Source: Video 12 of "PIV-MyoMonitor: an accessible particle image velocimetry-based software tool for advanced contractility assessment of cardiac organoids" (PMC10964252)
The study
The authors wrote open-source software that measures beating from ordinary videos. It matches small image windows between consecutive frames to obtain displacement velocity vectors. They apply it to several cardiac models made from human induced pluripotent stem cell-derived cardiomyocytes: patterned single cells, monolayers, engineered heart tissues and organoids.

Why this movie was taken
It is the engineered heart tissue example. Cardiomyocytes in a fibrin and Matrigel gel were cast around PDMS posts and recorded at day 30. No drug treatment is mentioned. Single panel, greyscale transmitted-light view of part of one tissue, with no fluorescent marker. The faint green marks appear to be the software's velocity vectors; the file has no caption, so this is inferred. A frame number is printed above the image (1 to 259). Frame rate, scale and the cell line used for this tissue are not given.

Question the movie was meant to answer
Does the tissue move during the recording, and if so when, where, in which direction and with what pattern over time?

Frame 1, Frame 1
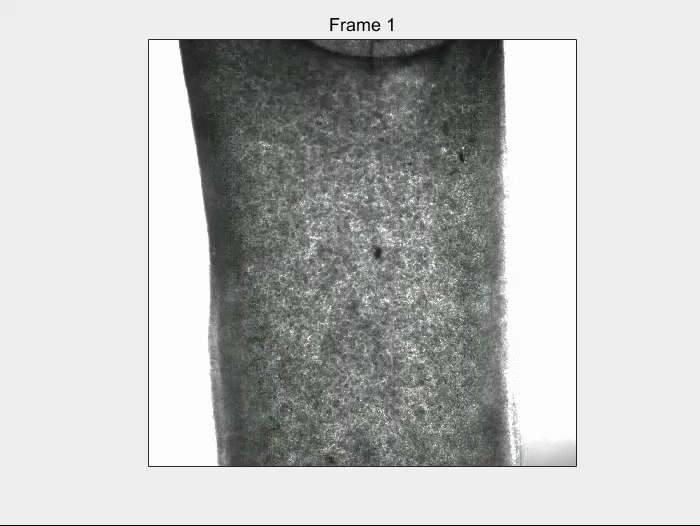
This engineered heart tissue is a strip of human iPSC-derived cardiomyocytes that has remodelled a fibrin and Matrigel gel over 30 days while held on PDMS posts. The curved boundary at one end is probably the edge of one post. The strip narrows away from it along one flank, as expected when cells compact a gel against fixed anchors. The mottled, densely packed interior gives no view of single cells or sarcomeres, but its texture provides the natural landmarks that velocimetry can follow.

In such tissues, an action potential spreads through gap junctions, calcium enters and triggers further release from the sarcoplasmic reticulum, and myosin pulls on actin in many cells almost together. The gel passes that force to the posts, which act as elastic springs: they load each shortening and help stretch the tissue back as calcium is cleared. The recording asks whether this tissue beats, and how its motion is distributed in space and time.

Right now the tissue is probably near rest between beats, because the velocity marks are faint and no long, aligned vectors cross it. A single frame cannot establish this: velocity also falls to near zero at peak shortening, so the rest position must come from later frames.

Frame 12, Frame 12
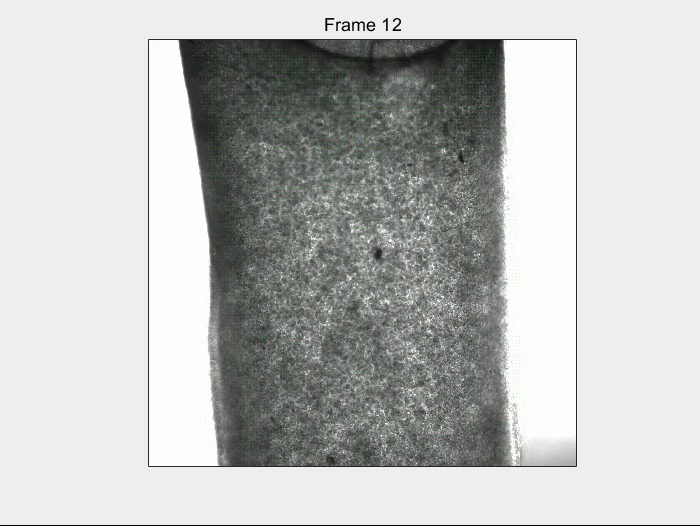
The tissue starts a contraction. It holds still until about frame 7, and by frame 12 the post edge and the central dark speck have both moved along the strip, by about the same distance, toward the tissue's middle. Tissue farther from the post has moved less than half as far. The shortening so far therefore lies mostly beyond the speck, while the part next to the post has been carried along without shortening. Around frames 8–10 the speck is even slightly ahead of the post edge, so that part is briefly stretched.

The tissue inside the narrowing flank also moves toward the midline, about as far as the speck moves lengthwise. This unequal motion rules out simple stage drift, and velocity marks are noticeable along that side as well as near the post.

Underneath, an action potential has probably just spread through the coupled cardiomyocytes, and rising calcium is letting myosin engage actin. The post lags by about a frame, probably because slack and elastic tissue must be taken up before it bends. Where the beat began electrically cannot be read from this.

The stillness beforehand supports the earlier reading of frame 1 as rest, though only a later return to that position would confirm it.

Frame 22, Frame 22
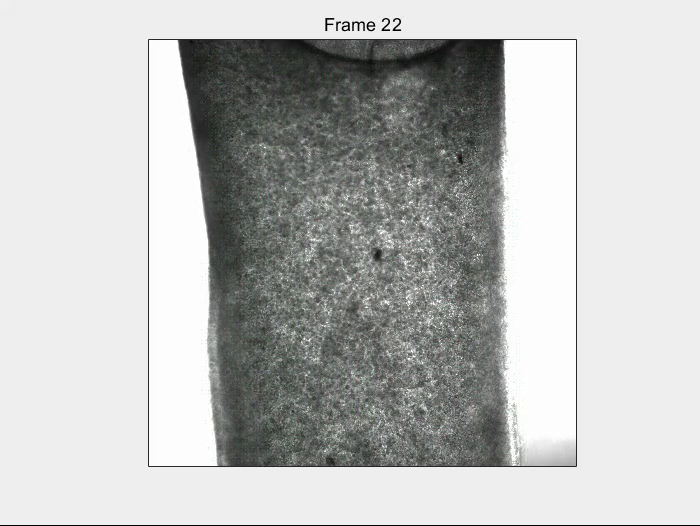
The tissue makes most of its shortening stroke here and reaches the peak of this contraction at about frame 21. The post edge more than doubles its displacement toward the tissue's middle, mostly by frame 17, then slows and holds. The central speck nearly doubles its own. Because the post edge moves more than the speck, the tissue next to the post, unshortened at the start, now shortens too. Shortening thus reaches the post end a few frames after it appeared farther along the strip.

The tissue inside the narrowing flank reaches its innermost position near frames 16–17 and then swings back, while the opposite flank's speck shifts toward the narrowing flank. The strip therefore sways sideways while lengthwise motion stalls. Weak velocity marks near the post here mean a held shortened state rather than rest.

Underneath, cross-bridges are probably still cycling while calcium remains raised, but tissue force has come close to balancing the elastic pull of the bent post. Pumping calcium back into the sarcoplasmic reticulum and out through the sodium-calcium exchanger should then tip that balance. The return along the strip has barely begun.

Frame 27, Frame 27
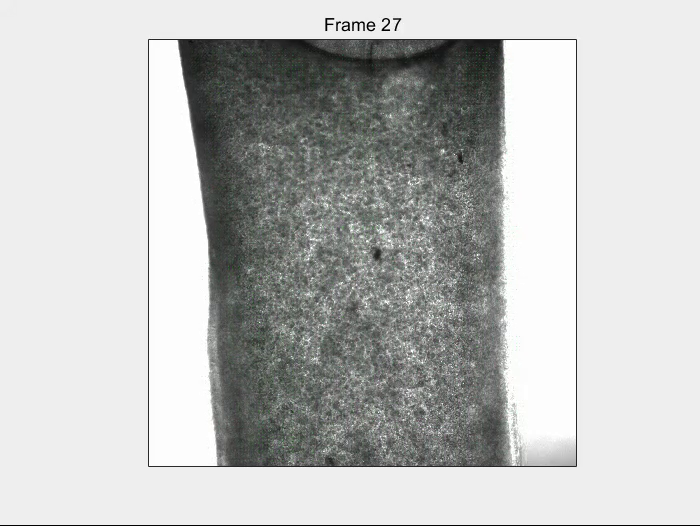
The tissue begins to relax, but not everywhere at once. The post edge gives back almost a third of its displacement by frame 27, and both dark specks move back as well. Along the narrowing flank far from the post, however, the tissue keeps moving toward the strip's middle until about frame 25 and only then turns. The two ends are therefore briefly moving in opposite directions.

The strip lengthens again in both parts, and somewhat more between the central speck and the far tissue than beside the post. The region that shortened first is thus also the first to let go. Velocity marks become noticeable again as movement resumes, and the reversal supports a peak at about frame 21.

Underneath, calcium is probably falling as SERCA and the sodium-calcium exchanger remove it from the cytosol. Thin filaments then switch off, fewer cross-bridges form, and the bent post's stored elastic energy can pull the tissue back out. The late far tissue may be pulled by cells outside the view that still hold force. The return is incomplete, so the rest position is not yet confirmed.

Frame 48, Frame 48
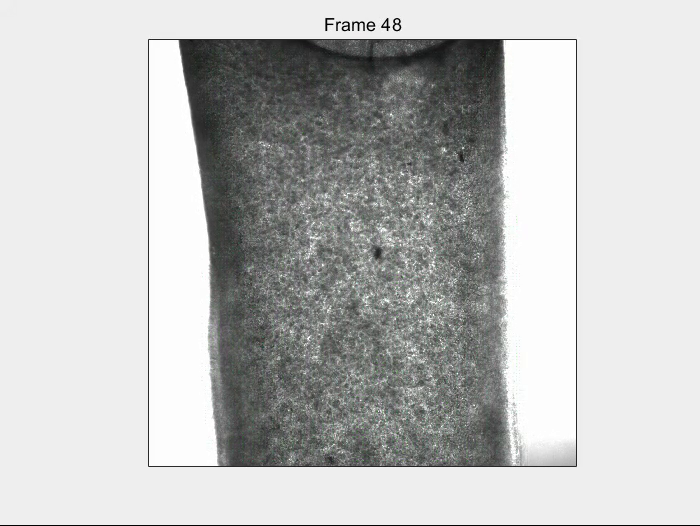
The tissue makes most of its return here and then settles, so this beat is close to complete. The post edge is half-way back by about frame 30, slows after about frame 35 and is almost at its starting position by frame 48. The central speck, which was already returning, is back by about frame 42. Relaxation takes roughly twice as long as shortening did.

The tissue along the narrowing flank far from the post recoils late and fast, between about frames 31 and 37, and overshoots its starting position slightly before creeping back. The velocity marks along that flank around frames 33–34 fit this recoil.

Underneath, calcium has probably fallen far enough that few cross-bridges remain attached. As the post straightens, its recoil force also drops, while the fibrin and Matrigel gel resists quick lengthening; both would make the last part of the return slow. The small overshoot fits a viscoelastic tissue being pulled back by the post. A stable pause here would support this as the rest position.

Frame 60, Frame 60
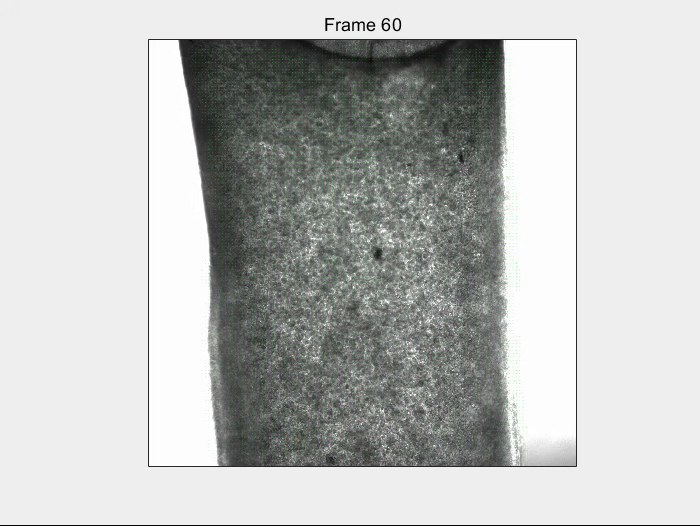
The tissue rests through most of this interval and then starts a second contraction. The post edge holds its position through about frame 57, the stable pause expected if the tissue had reached rest. Far from the post, tissue along the narrowing flank creeps slightly toward the strip's middle during the pause, so rest there is not completely still. Small sideways shifts of the whole strip also occur around frames 47–52, before any shortening.

By frame 60 the post edge and both specks have moved together toward the tissue's middle, the central speck at least as far as the post edge. As at the first onset, the part next to the post is carried along before it shortens. Velocity marks strengthen along the narrowing flank around frame 55 and near the post by frame 59; a few outside the tissue are weak evidence alone.

During the pause, calcium was probably low and the cells were electrically recovering. Fibrin-based tissues on silicone posts made from human embryonic stem cells can beat spontaneously and regularly (PMC3197640), so a pacemaking cell group could have triggered this beat, though external pacing cannot be excluded. The two onsets are about 49 frames apart; a third near frame 106 would suggest a regular rhythm.

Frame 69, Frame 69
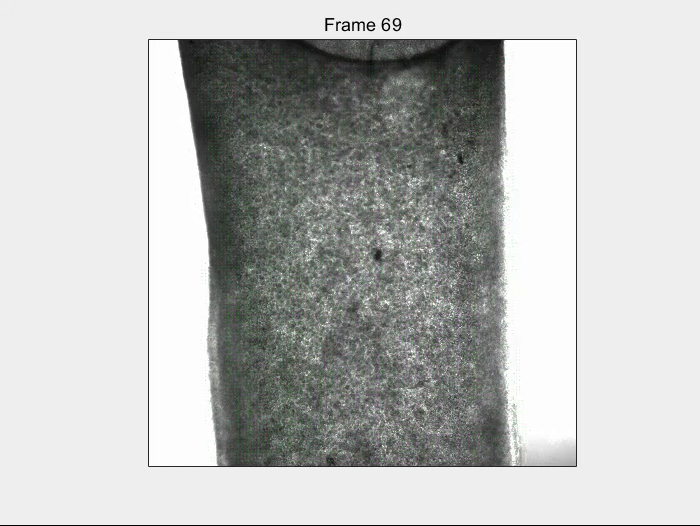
The tissue carries its second contraction through to its peak, confirming the onset at frame 60. The post edge more than triples its displacement by frame 69, and the central speck more than doubles its own. The part of the strip next to the post starts shortening only after about frame 61, then catches up with the tissue beyond the speck. The total change is small: the strip shortens by roughly half a percent of its length.

The tissue inside the narrowing flank moves farthest toward the midline by frame 65. The whole strip then shifts sideways toward that flank within about four frames, most strongly far from the post. This is a real tissue movement, and it explains the strong velocity marks around frame 67, when lengthwise motion is slowing. By frame 69 both outlines of the strip near the post lie slightly outside their resting positions, so the strip is wider by a few tenths of a percent, as expected when tissue of fixed volume shortens.

The similar time course to the first beat suggests that the calcium rise and its removal repeat closely, with rising force again slowed by the post's growing elastic resistance. Relaxation is not yet visible.

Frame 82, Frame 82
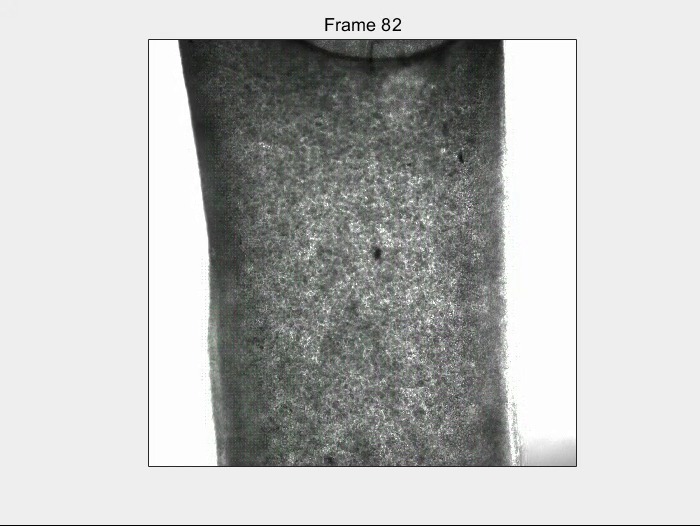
The tissue relaxes from its second contraction but has not reached rest by frame 82. The post edge changes little until about frame 71, retreats fastest around frames 74–78 and is half-way back at about frame 79; a third of its displacement still remains at the end. Both dark specks return by a similar fraction. Tissue along the narrowing flank far from the post keeps advancing until about frame 75 and then recoils, so the ends again turn several frames apart.

The strip lengthens both beside the post and beyond the central speck, and the part beyond the speck lets go earlier. The sideways shift toward the narrowing flank continues to about frames 76–77; then the opposite flank's speck returns. Velocity marks along the narrowing flank around frame 73 fit this sideways motion, and they weaken by the end as the whole strip slows.

The reversal near frame 70 follows the first beat's by about 49 frames. Calcium is probably being cleared again, so cross-bridges detach and the bent post stretches the tissue back out. As the post straightens it has less elastic force left to give, which could explain the slow tail.

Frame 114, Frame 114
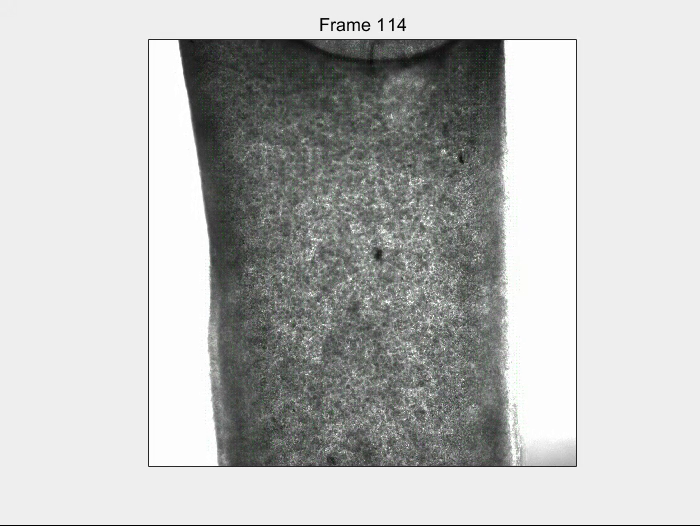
The tissue finishes relaxing, rests, and then contracts a third time, close to when a regular rhythm predicted. The post edge is still returning until about frame 92, then holds to about frame 105. Over the same pause the far tissue along the narrowing flank creeps from a slight overshoot back past its starting point, so only the post end is truly still.

The first movement, around frames 105–107, is clearest far from the post along the opposite flank, which shifts toward the midline; the narrowing flank follows from about frame 108. By frame 114 the post edge has covered about three-quarters of the previous beat's travel, and both specks have moved nearly as far. Shortening is again well established beyond the central speck before it builds beside the post.

Onset is about 49 frames after the last. Such even spacing suits a stable pacemaking group whose cells depolarise steadily between beats and excite the rest through gap junctions, but external pacing would look the same. The mechanical order need not follow the electrical one: in stem cell-derived cardiomyocyte sheets, contraction began at several sites although excitation spread from one region (PMC7511828). The peak of this beat is not yet established.

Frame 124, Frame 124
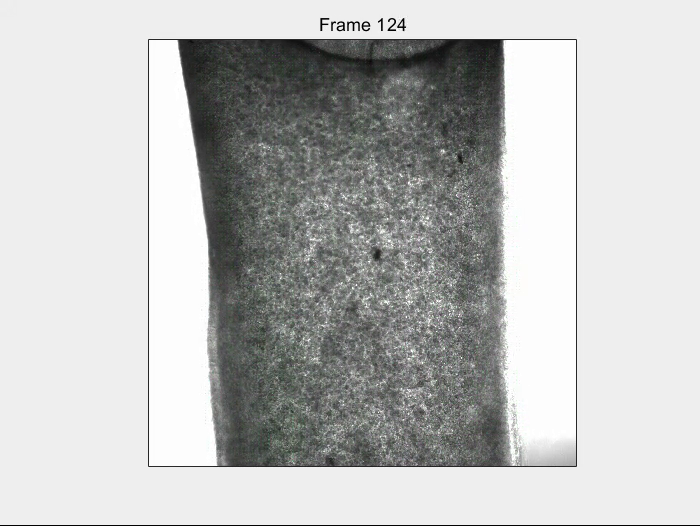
The tissue passes the peak of its third contraction and is clearly relaxing by the end. The post edge moves in until about frame 119, then gives back about a fifth of its displacement by frame 124, with the central speck following. Along the narrowing flank far from the post, tissue is still moving toward the strip's middle, so relaxation again starts at the post end of the view first. The turn comes about 49 frames after the second beat's, so contraction duration as well as onset repeats.

The strip also sways sideways toward its narrowing flank. Between frames 114 and 124 the tissue inside that flank gives up almost all of its earlier movement toward the midline, and both specks shift the same way by more than half the central speck's lengthwise travel. The outline of the narrowing flank moves outward as well. The same sideways return followed the inward movement in the previous beat, which favours a beat-linked sway over stage movement.

Falling calcium is probably letting cross-bridges detach faster than they form, so the bent post gradually wins. Uneven fibre pull or a post recoiling off-axis could make the strip sway as force changes. Velocity marks along this flank around frames 121–122 fit the sway, though they need not mean that cells there relax first.

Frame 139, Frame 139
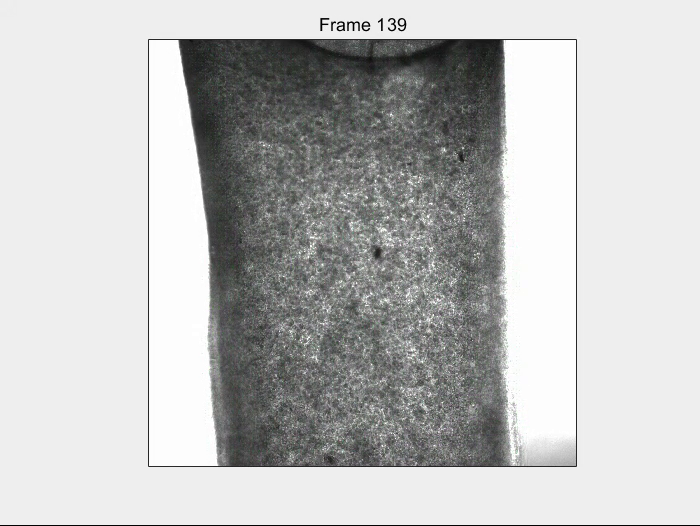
The tissue relaxes from its third contraction and is nearly settled by frame 139. The post edge passes half-way back at about frame 129 and has about a tenth of its displacement left at the end. The central speck is fully back by then. Along the narrowing flank far from the post, tissue turns at about frame 125, recoils fastest around frames 129–134 and overshoots its starting position slightly. Velocity marks there around frames 127–131 fit that recoil, and their fading fits approaching rest rather than a held contraction.

The opposite flank's speck moves back sideways to where it began, so its sway is a reversible part of the beat rather than steady stage drift. The tissue inside the narrowing flank instead settles slightly beyond its starting position, toward the flank.

Calcium is probably back near its resting level, leaving few attached cross-bridges, while the straightening post and the gel's viscous drag set the slow finish. If the roughly 49-frame rhythm holds, the next contraction should begin around frame 155.

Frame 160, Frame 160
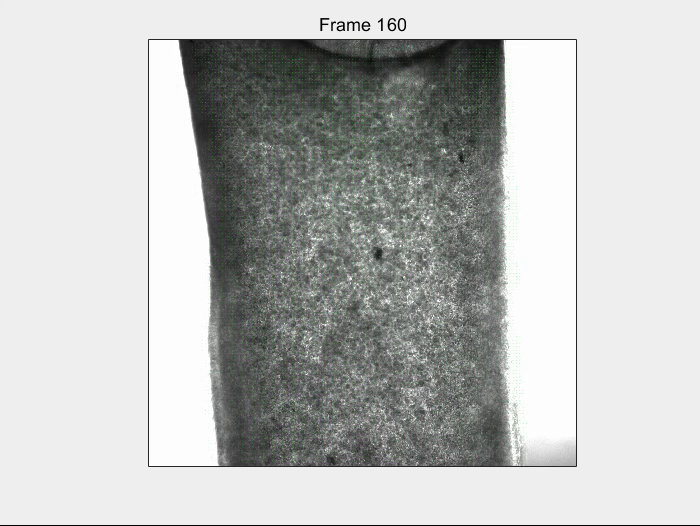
The tissue completes its rest and then begins a fourth contraction when predicted. The post edge loses its last small displacement by about frame 150 and holds to about frame 155. During this pause the far tissue along the narrowing flank creeps slowly toward the strip's middle, as in the two earlier pauses, so that side never fully stops.

By frame 160 the post edge and the central speck have moved equally far toward the tissue's middle, while tissue farther from the post has moved less. The early shortening therefore lies beyond the speck, and the part next to the post was first stretched very slightly. The tissue inside the narrowing flank moves toward the midline by a similar amount, mostly after frame 157, which is where velocity marks are noticeable at that time; by frame 160 they are strong near the post too.

Cells in that part may shorten first, or the softer, compliant post end may simply yield last. Motion alone does not establish a conduction path. Four onsets about 49 frames apart strengthen the case for a steady trigger, probably a spontaneous pacemaking group or external pacing. Each pause probably gives the cells time to clear calcium and recover excitability.

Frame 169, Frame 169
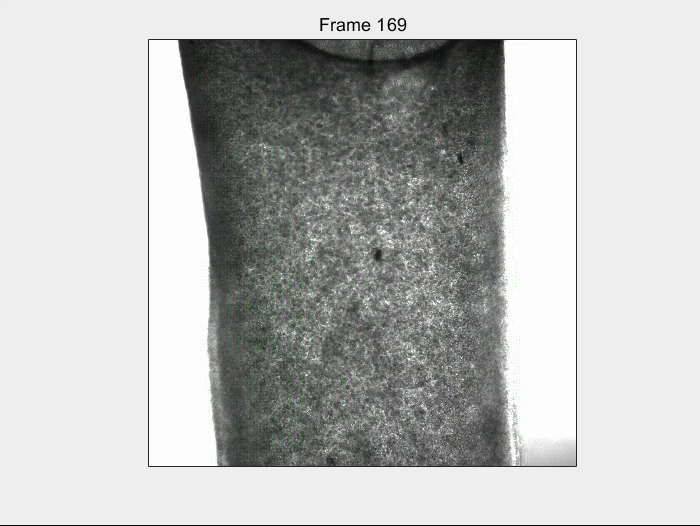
The tissue carries its fourth contraction to its peak at about frame 169. The post edge more than doubles its displacement, mostly by about frame 165, and the central speck nearly doubles its own. The part next to the post now shortens and accounts for much of the added shortening. Velocity marks near the post fade as the advance slows, which fits force approaching balance with the bent post's elastic pull, probably while calcium is still raised.

Near frame 166 the tissue inside the narrowing flank starts to swing back from its inward position, and the opposite flank's speck shifts toward that flank. Marks reappear along the narrowing flank as this happens. The same sideways return came at this phase of the earlier beats, so it is part of the beat rather than stage movement. Both outlines of the strip near the post lie slightly outside their resting positions by frame 169, so the strip is again a little wider while it is short.

Uneven fibre tension, or cells on one side losing force earlier, could produce the sway, but the two cannot be told apart here. The post has not started back, although tissue far from it along the narrowing flank is still advancing.

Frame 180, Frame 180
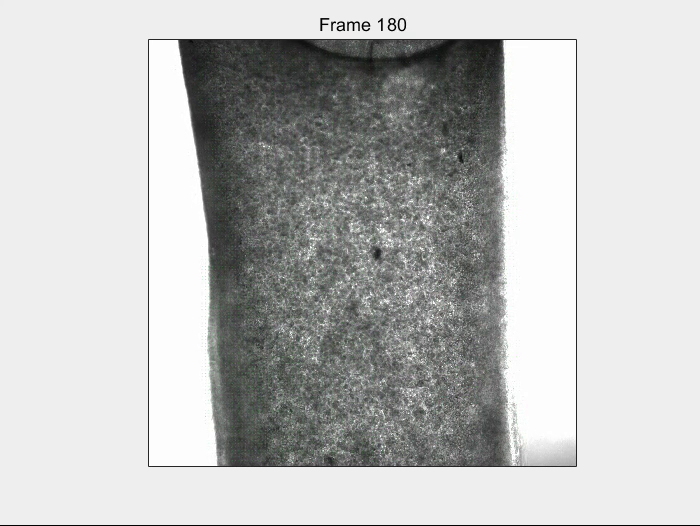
The tissue turns from its fourth peak and completes more than half of its relaxation. The post edge starts back after about frame 171 and has lost over 60% of its displacement by frame 180. Both dark specks return by a similar fraction, so the strip lengthens along its whole visible length and not only beside the post; the part beyond the central speck lets go first. Tissue along the narrowing flank far from the post advances until about frame 173 and then recoils.

The sideways sway toward the narrowing flank peaks at about frame 173, just as the post is beginning its return, and the opposite flank's speck then moves back. Velocity marks along that flank through frame 171 and nearer the post around frames 175–176 fit this order: sideways return first, lengthwise return next.

The turn falls about 49–50 frames after the third beat's, so relaxation timing repeats along with onset. Tension may become uneven across the strip as calcium falls, before overall force drops enough for the bent post to pull the tissue out. Complete rest has not been reached.

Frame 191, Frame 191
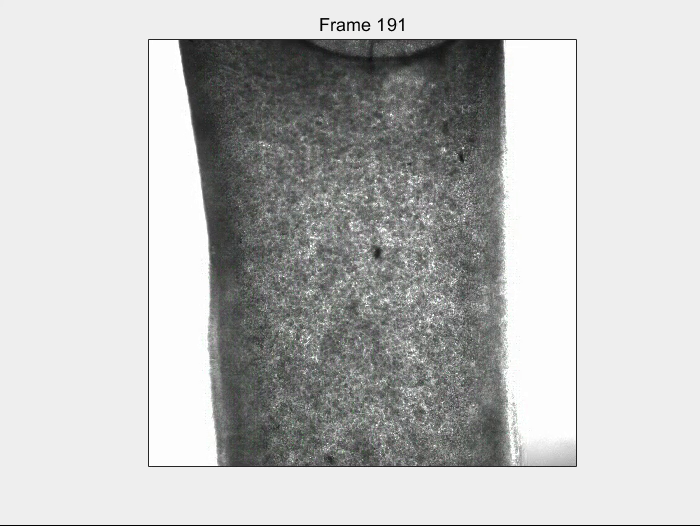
The tissue finishes relaxing from its fourth contraction and comes close to rest. The post edge gives back most of the displacement it still had at frame 180, with a slow tail and a small remainder at frame 191. The central speck is back by about frame 187. The largest movement is far from the post along the narrowing flank, where tissue recoils quickly to a slight overshoot by about frame 187 and then begins to creep back. Velocity marks along that flank around frames 181–185 report this recoil and fade as it ends. Because the post has returned, this quiet fits rest rather than a held contraction.

Calcium is probably near its resting level by now, leaving few attached cross-bridges. The nearly straight post then has little recoil left to overcome the gel's viscous drag, which could explain the slow tail seen after every beat. No new shortening appears, so the cells are probably recovering excitability. If the roughly 49-frame rhythm holds, a fifth contraction should begin around frame 204.

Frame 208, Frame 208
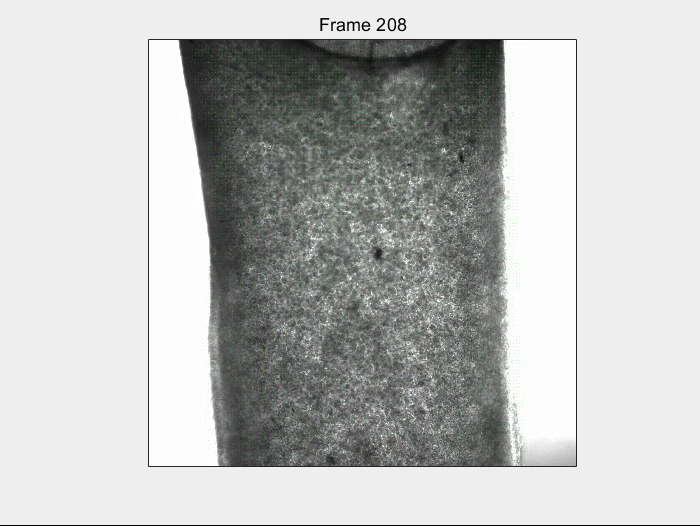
The tissue rests, then starts a fifth contraction on schedule. The post edge reaches its resting place by about frame 196 and holds to about frame 204, confirming that the fourth beat had fully relaxed. The far tissue along the narrowing flank again creeps slowly toward the strip's middle during the pause. This recurring creep may be slow viscoelastic recovery after the overshoot, though a small rise in resting tension outside the view is also possible.

By frame 208 the central speck has moved slightly farther toward the tissue's middle than the post edge, and tissue farther away has moved about half as much. Shortening has therefore begun beyond the speck, with the part next to the post still slightly stretched. The tissue inside the narrowing flank moves toward the midline by as much as the speck moves lengthwise. That motion matches the velocity marks that appear there around frame 205 and strengthen near the post from about frame 207.

The fourth beat began with the same order, although the third began along the opposite flank. Earlier activation in one part, or slack taken up before the post yields, would each fit. Five evenly spaced onsets fit a steady trigger, intrinsic or external. The peak is still to come.

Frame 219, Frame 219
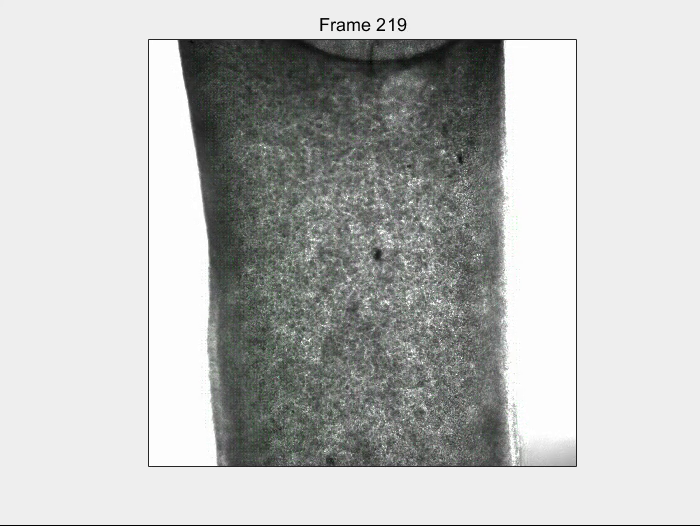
The tissue carries its fifth contraction through its peak, reached at about frames 217–218. The post edge more than triples its displacement by then and is only just past its limit at frame 219. The central speck doubles its own displacement. As in earlier beats, the part next to the post shortens last and fastest. Velocity marks near the post weaken by about frames 212–215, the slowing expected as force approaches balance with the bent post's pull, probably with calcium still raised and cross-bridges cycling.

From about frame 215 the tissue inside the narrowing flank swings back from its inward position, and by frame 219 the opposite flank's speck has shifted clearly toward that flank. Marks along the narrowing flank from frame 217 report this sway, which has now appeared at the same phase of every beat. A fixed asymmetry in the tissue, such as uneven fibre alignment or thickness, or an off-axis post, would explain why it repeats; cells relaxing earlier on one side remain possible. Far from the post, tissue along the narrowing flank is still advancing, so the strip has not turned as a whole.

